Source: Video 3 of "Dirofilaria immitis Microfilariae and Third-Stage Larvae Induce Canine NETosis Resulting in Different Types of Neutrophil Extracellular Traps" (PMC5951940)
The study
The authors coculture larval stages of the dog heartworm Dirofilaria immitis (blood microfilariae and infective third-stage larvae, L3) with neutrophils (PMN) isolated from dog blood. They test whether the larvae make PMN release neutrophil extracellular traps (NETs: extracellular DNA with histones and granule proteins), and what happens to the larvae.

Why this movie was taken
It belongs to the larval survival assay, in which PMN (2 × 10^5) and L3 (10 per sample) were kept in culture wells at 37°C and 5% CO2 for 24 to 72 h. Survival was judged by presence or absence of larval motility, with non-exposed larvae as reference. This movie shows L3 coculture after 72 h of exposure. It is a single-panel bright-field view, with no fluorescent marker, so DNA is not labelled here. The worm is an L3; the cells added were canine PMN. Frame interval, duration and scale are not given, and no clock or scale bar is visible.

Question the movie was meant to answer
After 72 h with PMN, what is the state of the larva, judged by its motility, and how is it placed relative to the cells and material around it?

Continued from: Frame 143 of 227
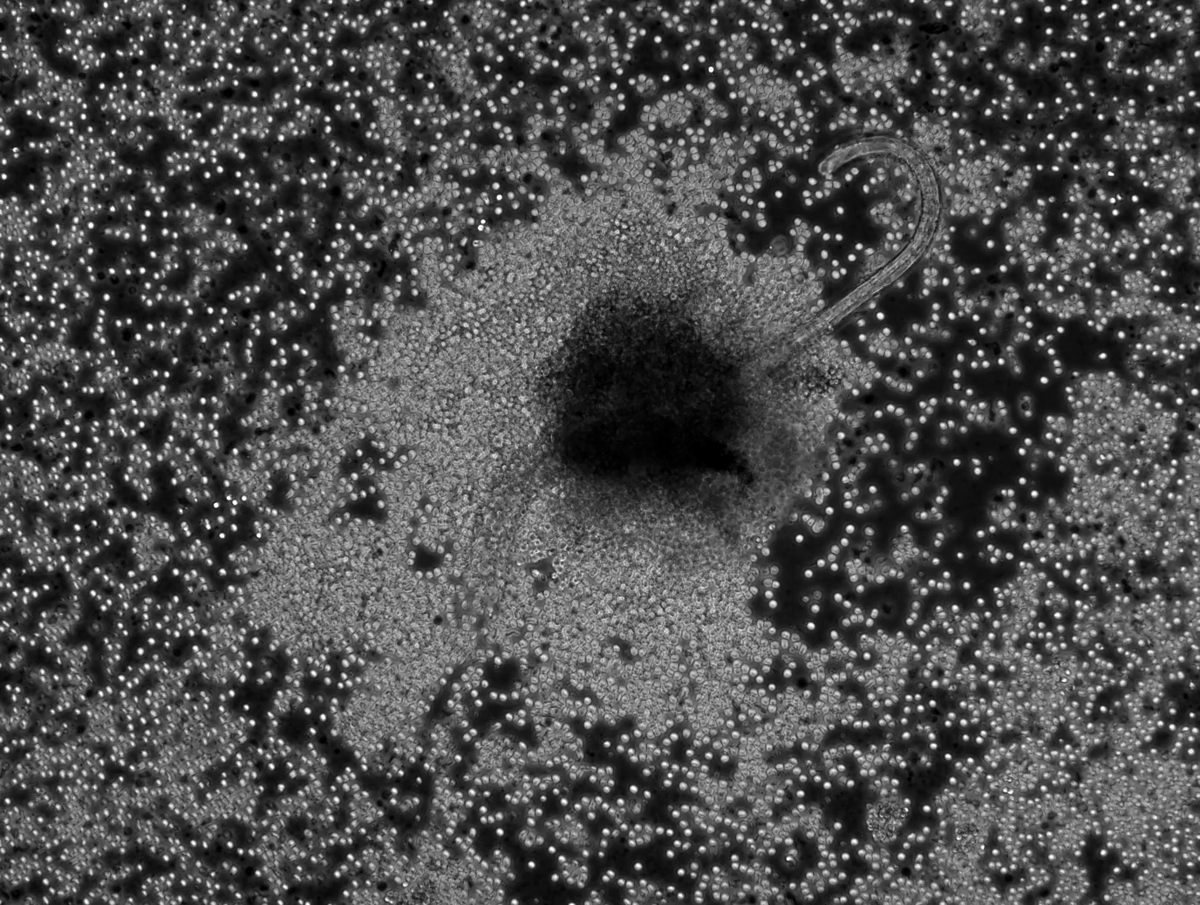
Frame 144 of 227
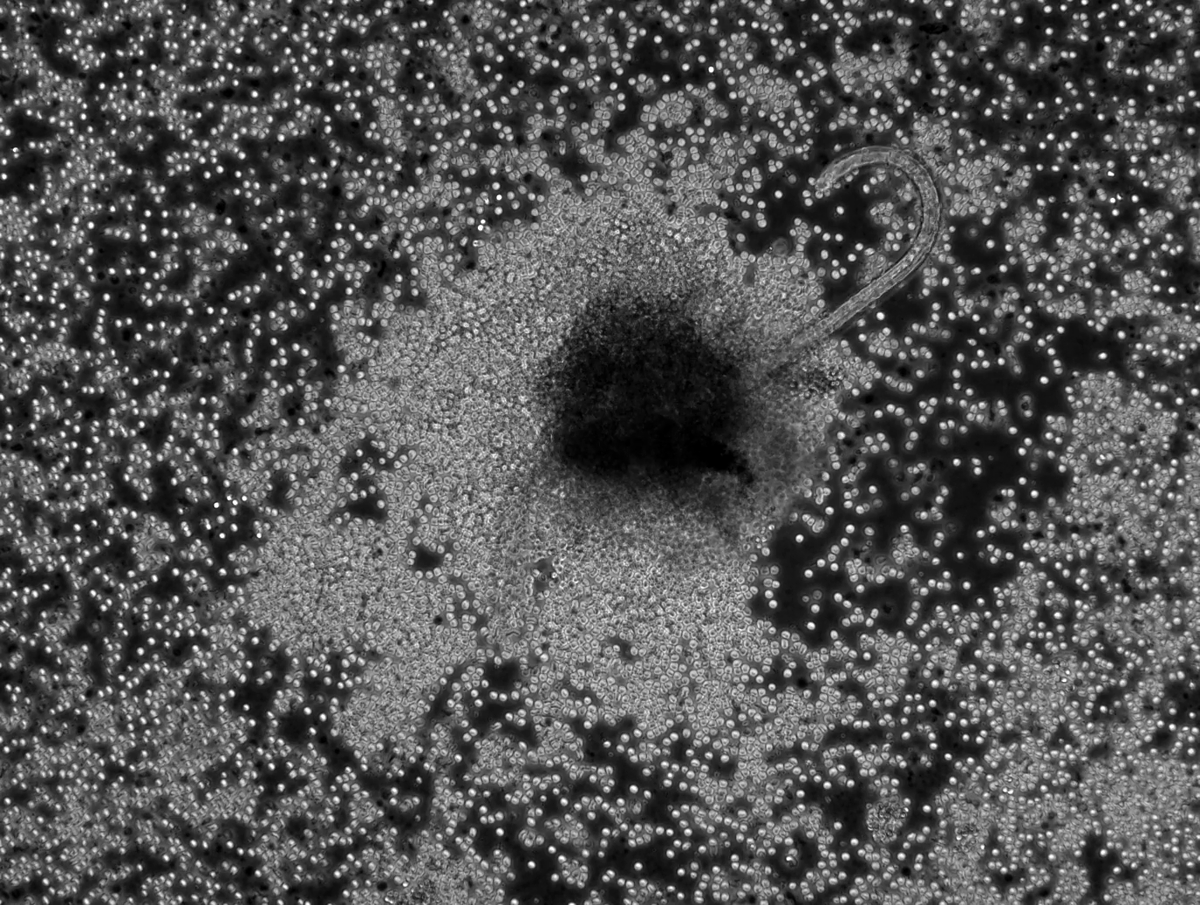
The larva is still tightening its terminal hook: the tip curls about one body width farther back toward the aggregate, while the segment at the entry shifts by only about a quarter of a body width toward the clustered material beside it. Muscle on the inner side of the curve is probably still shortening, and the first movement at the base suggests that the next stroke is starting there.

The strand beyond the core keeps going in the direction of its far swing, moving closer to the side on which the free part lies. It is faint, and one step cannot settle whether there is one larva or two.

The neutrophils stay in place. Their crisper ringed outlines come from a refocus, not from a change in the cells. Because the larva remains readable as the settled layer sharpens, its free part probably lies only slightly above those cells, which refines my earlier depth reading. The core stays opaque at this plane too, so the mass holding the larva is still intact.

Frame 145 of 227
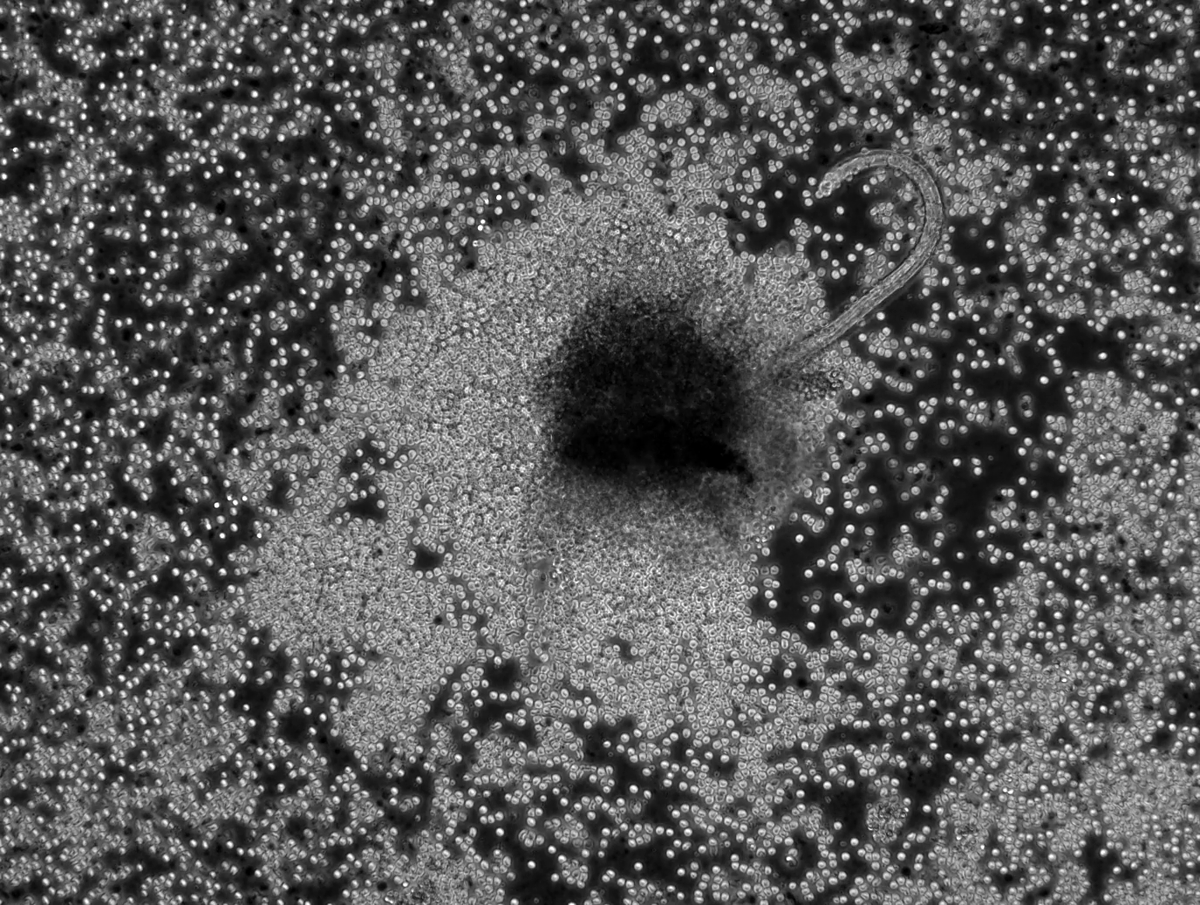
The larva's movement now comes from its anchor while its terminal hook holds its shape: the segment beside the clump pivots by about another quarter to third of a body width toward the clustered material it had swung away from, and the tip barely curls farther. Muscle near the entry has therefore probably begun the next stroke before the hook unwinds, although recoil of a compliant grip could also help.

The strand beyond the core goes on swinging the same way, by roughly two body widths, and now lies straighter. Both exposed parts are turning in this step, the strand much faster than the free part, but that cannot decide between one larva and two.

The clustered material stays put as the body approaches, again suggesting that it sticks to the aggregate more than to the cuticle. The surrounding neutrophils also hold their places, so the hold persists.

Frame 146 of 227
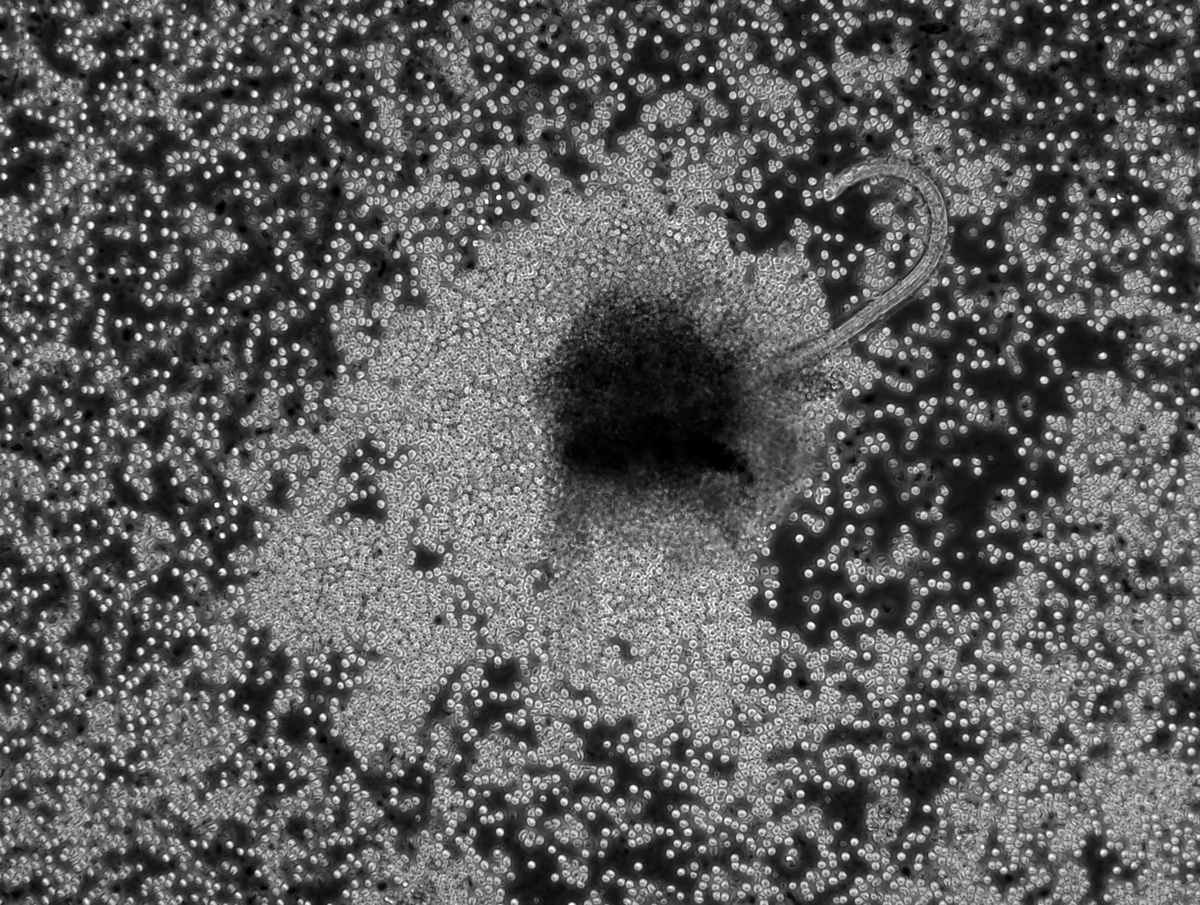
The larva continues the stroke that began at its anchor and speeds up: the segment beside the clump pivots by about two thirds of a body width toward the clustered material, roughly double the previous step. The terminal hook is carried along by a similar amount with little change in shape, so it is not unwinding yet. A growing step in the same direction makes active shortening of muscle near the entry more likely than a brief recoil of the grip, though the hidden segment could be contributing.

The aggregate yields as the body pulls on it: the shaded fringe around the core changes on several sides, while its opaque centre and the settled neutrophils stay in place. The hidden part of the larva is probably moving inside this softer fringe. The strand beyond the core is faint but nearly stationary after its fast swing, so the two exposed parts are not moving in step here, and the number of larvae remains open. The exposed length still hardly changes, and the grip holds.

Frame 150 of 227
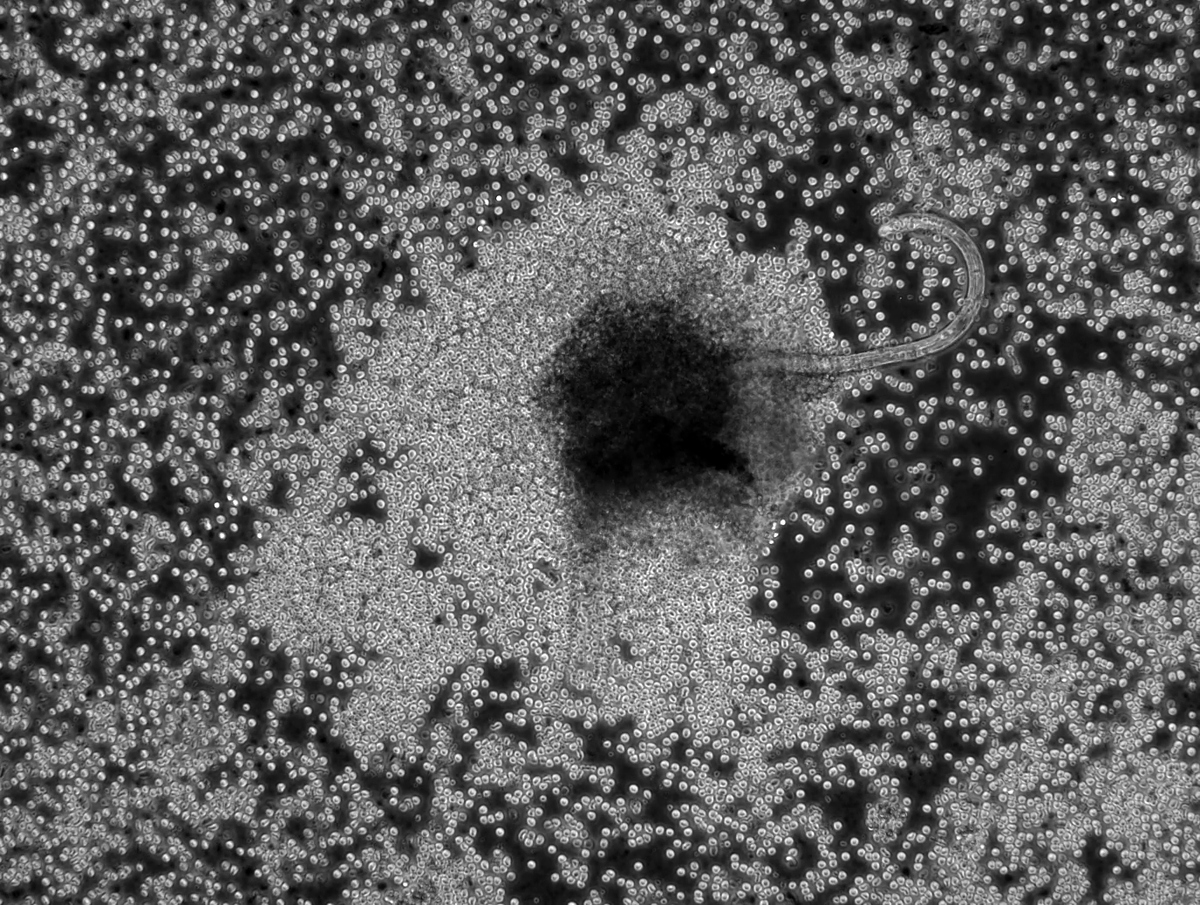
The larva carries its stroke through: the segment beside the clump pivots steadily until it reaches the clustered material it had swung away from, and the whole hook travels with it, the tip shifting about three body widths. The hook still does not unwind. Because the base turns while the hook holds, the bending torque probably comes from muscle at the entry and in the hidden segment while the outer muscles hold their shortening.

The aggregate deforms with the stroke. Its shaded fringe thins where the body enters, exposing the larva almost to the core, and the core's lower margin is reshaped, as if the hidden body shifts within a soft mass. The extra visible length is probably this uncovering, although slight slippage is possible.

Beyond the core the strand drifts only slightly toward the free part's side. Its two dark lines are the edges of one out-of-focus body about as wide as the free part, so they are not evidence for extra larvae. Most neutrophils keep their places, and the larva remains held but vigorous.

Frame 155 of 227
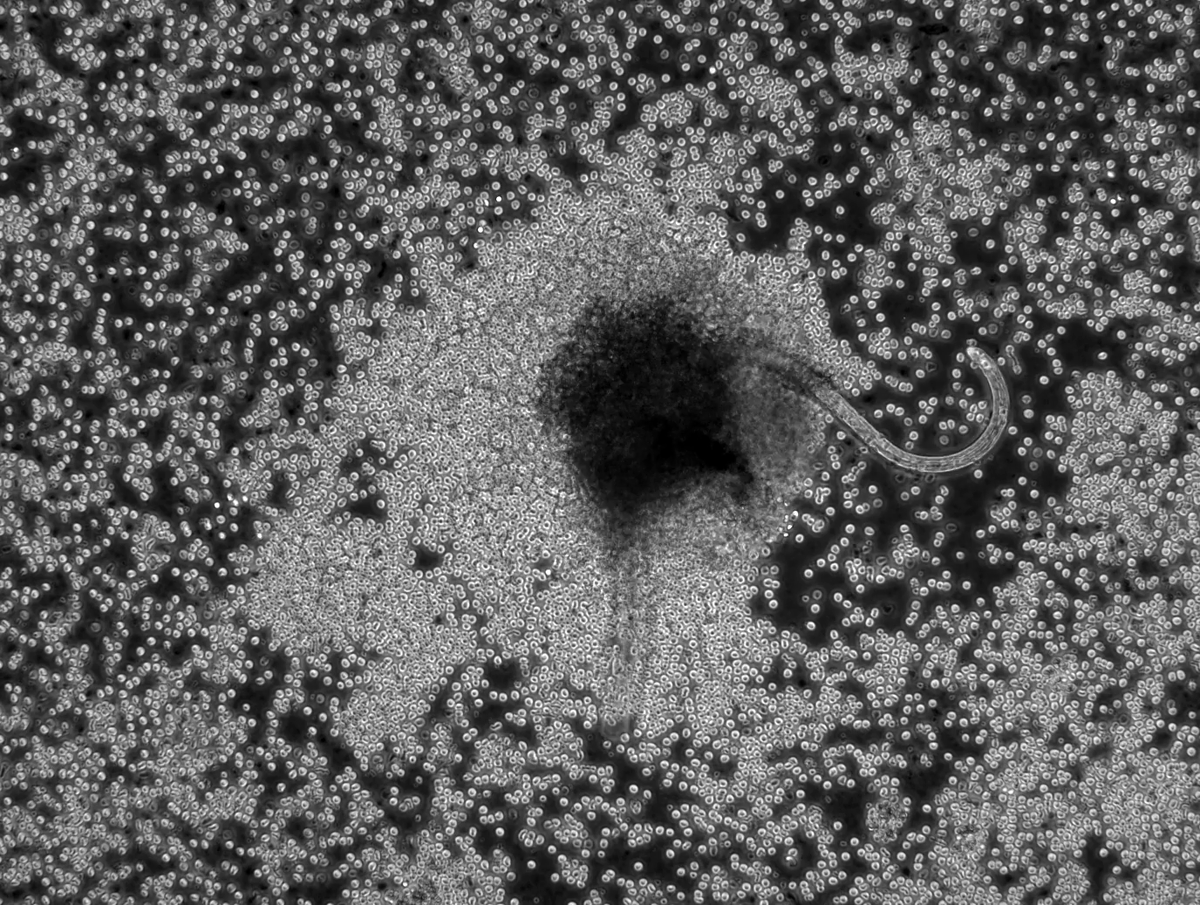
The larva starts another bending wave. While its terminal hook persists, a counter-curve forms beside the clump and turns the body into an S, as in the earlier cycle. Muscle on the side opposite the hook's inner curve probably shortens near the entry. The base swings steadily across the cell-poor patch; the tip is carried along as the hook unwinds slightly.

The strand beyond the core swings on toward the free part's side and stands out more clearly. The two exposed parts close toward each other, and the counter-curve bends the way a hidden middle joining them would. This favours one larva flexing about its trapped middle, though the connection remains hidden.

The core's lower margin is drawn out along that strand, so the mass still yields. The entry segment is shaded again, supporting uncovering rather than lasting slippage. Outlying neutrophils stay settled.

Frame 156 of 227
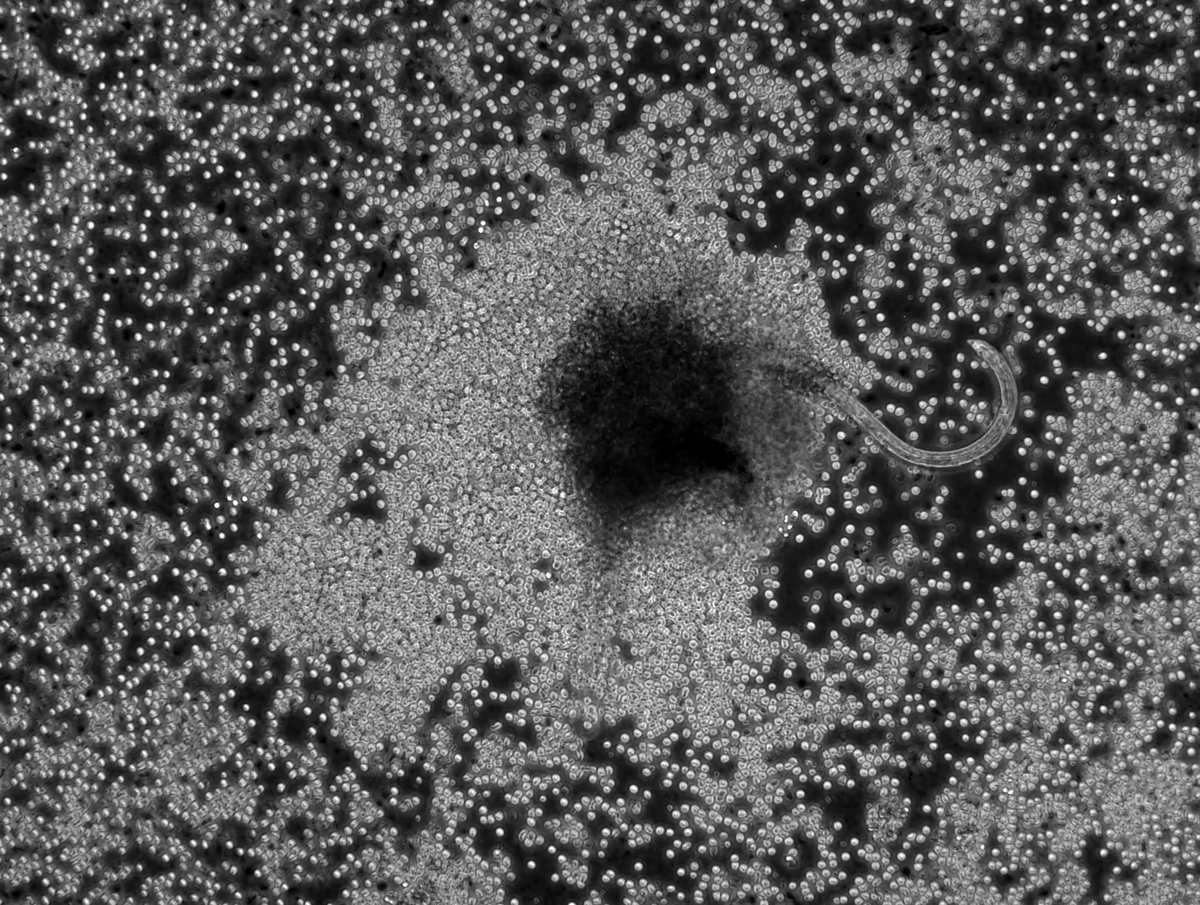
The larva briefly checks its stroke. The segment beside the clump rocks back against its sweep by somewhat less than half a body width, and the hook moves outward by about half a width almost as a unit, with the tip barely opening. The displacement therefore probably comes from the counter-curve at the entry or the hidden middle relaxing, or from recoil of the stretched grip, and it does not show the larva working free.

The strand beyond the core rebounds in the same step, about a body width away from the free part's side, and the drawn-out lower margin of the core goes with it. The two exposed parts, which had been closing, thus spring apart together. That coupling is what a hidden middle joining them would produce, although two larvae embedded in one elastic mass could also recoil together.

The settled neutrophils keep their places; their brighter centres come from a refocus. The larva's internal structure and the clustered cells at its entry sharpen in the same plane, which again suggests both lie slightly above the bottom layer.

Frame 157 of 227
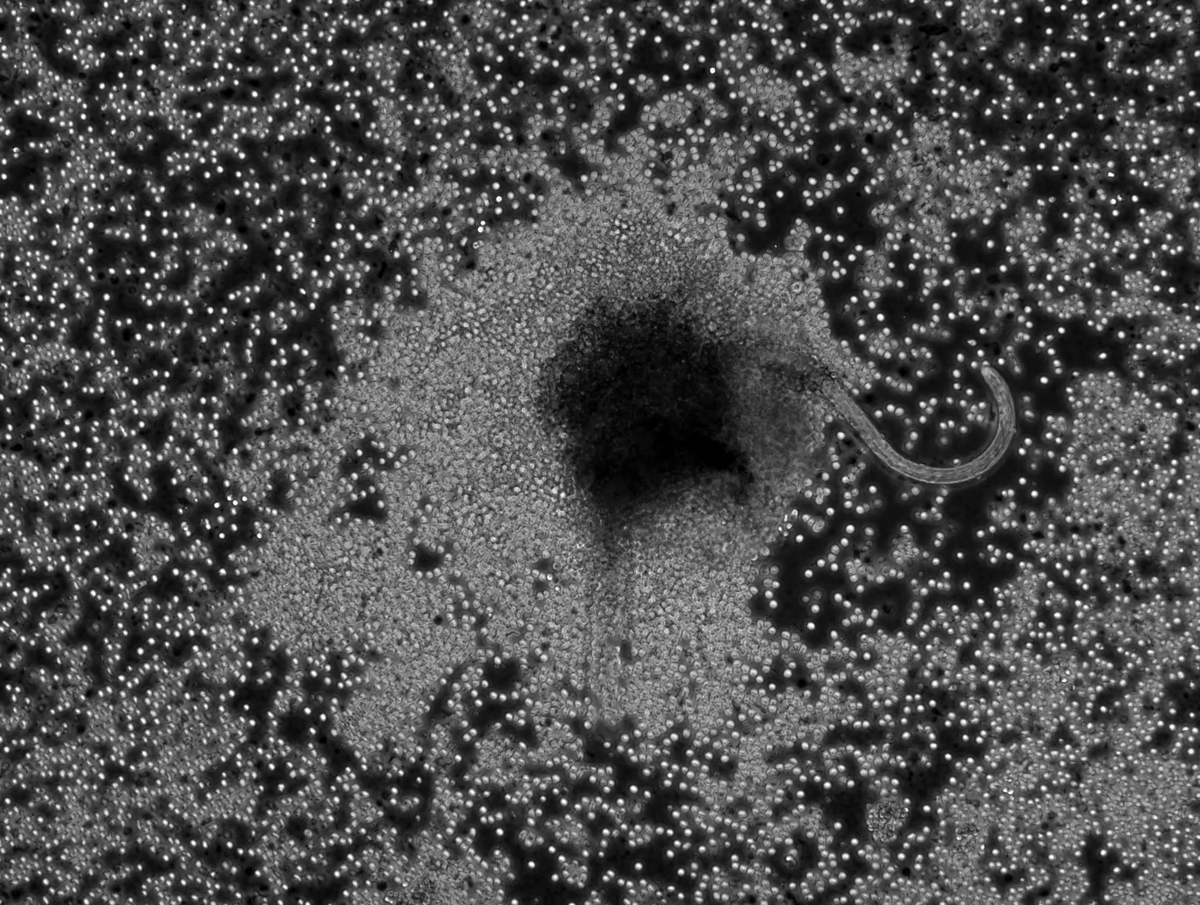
The larva resumes its sweep across the cell-poor patch after the brief recoil. The segment beside the clump pivots again in the original direction, and the hook is carried along by about a body width with little unwinding. Because the curve keeps most of its shape, the turning force probably still comes from muscle near the entry or in the hidden middle, while the inner side of the hook stays shortened. The renewed sweep, larger than the recoil, suggests an active stroke momentarily checked rather than ended.

The clustered material at the entry and the core's dark margin barely move as the body turns, and no clear length is gained, so the hold persists. The strand beyond the core is plainer and nearly straight, and it too turns back slightly toward the free part's side. Both exposed parts resuming together again suggests coupling through the mass, without resolving one larva from two.

The settled neutrophils become bright spots without moving, again a refocus. The larva and some cells on the aggregate stay readable in this plane, consistent with both lying above the bottom layer.

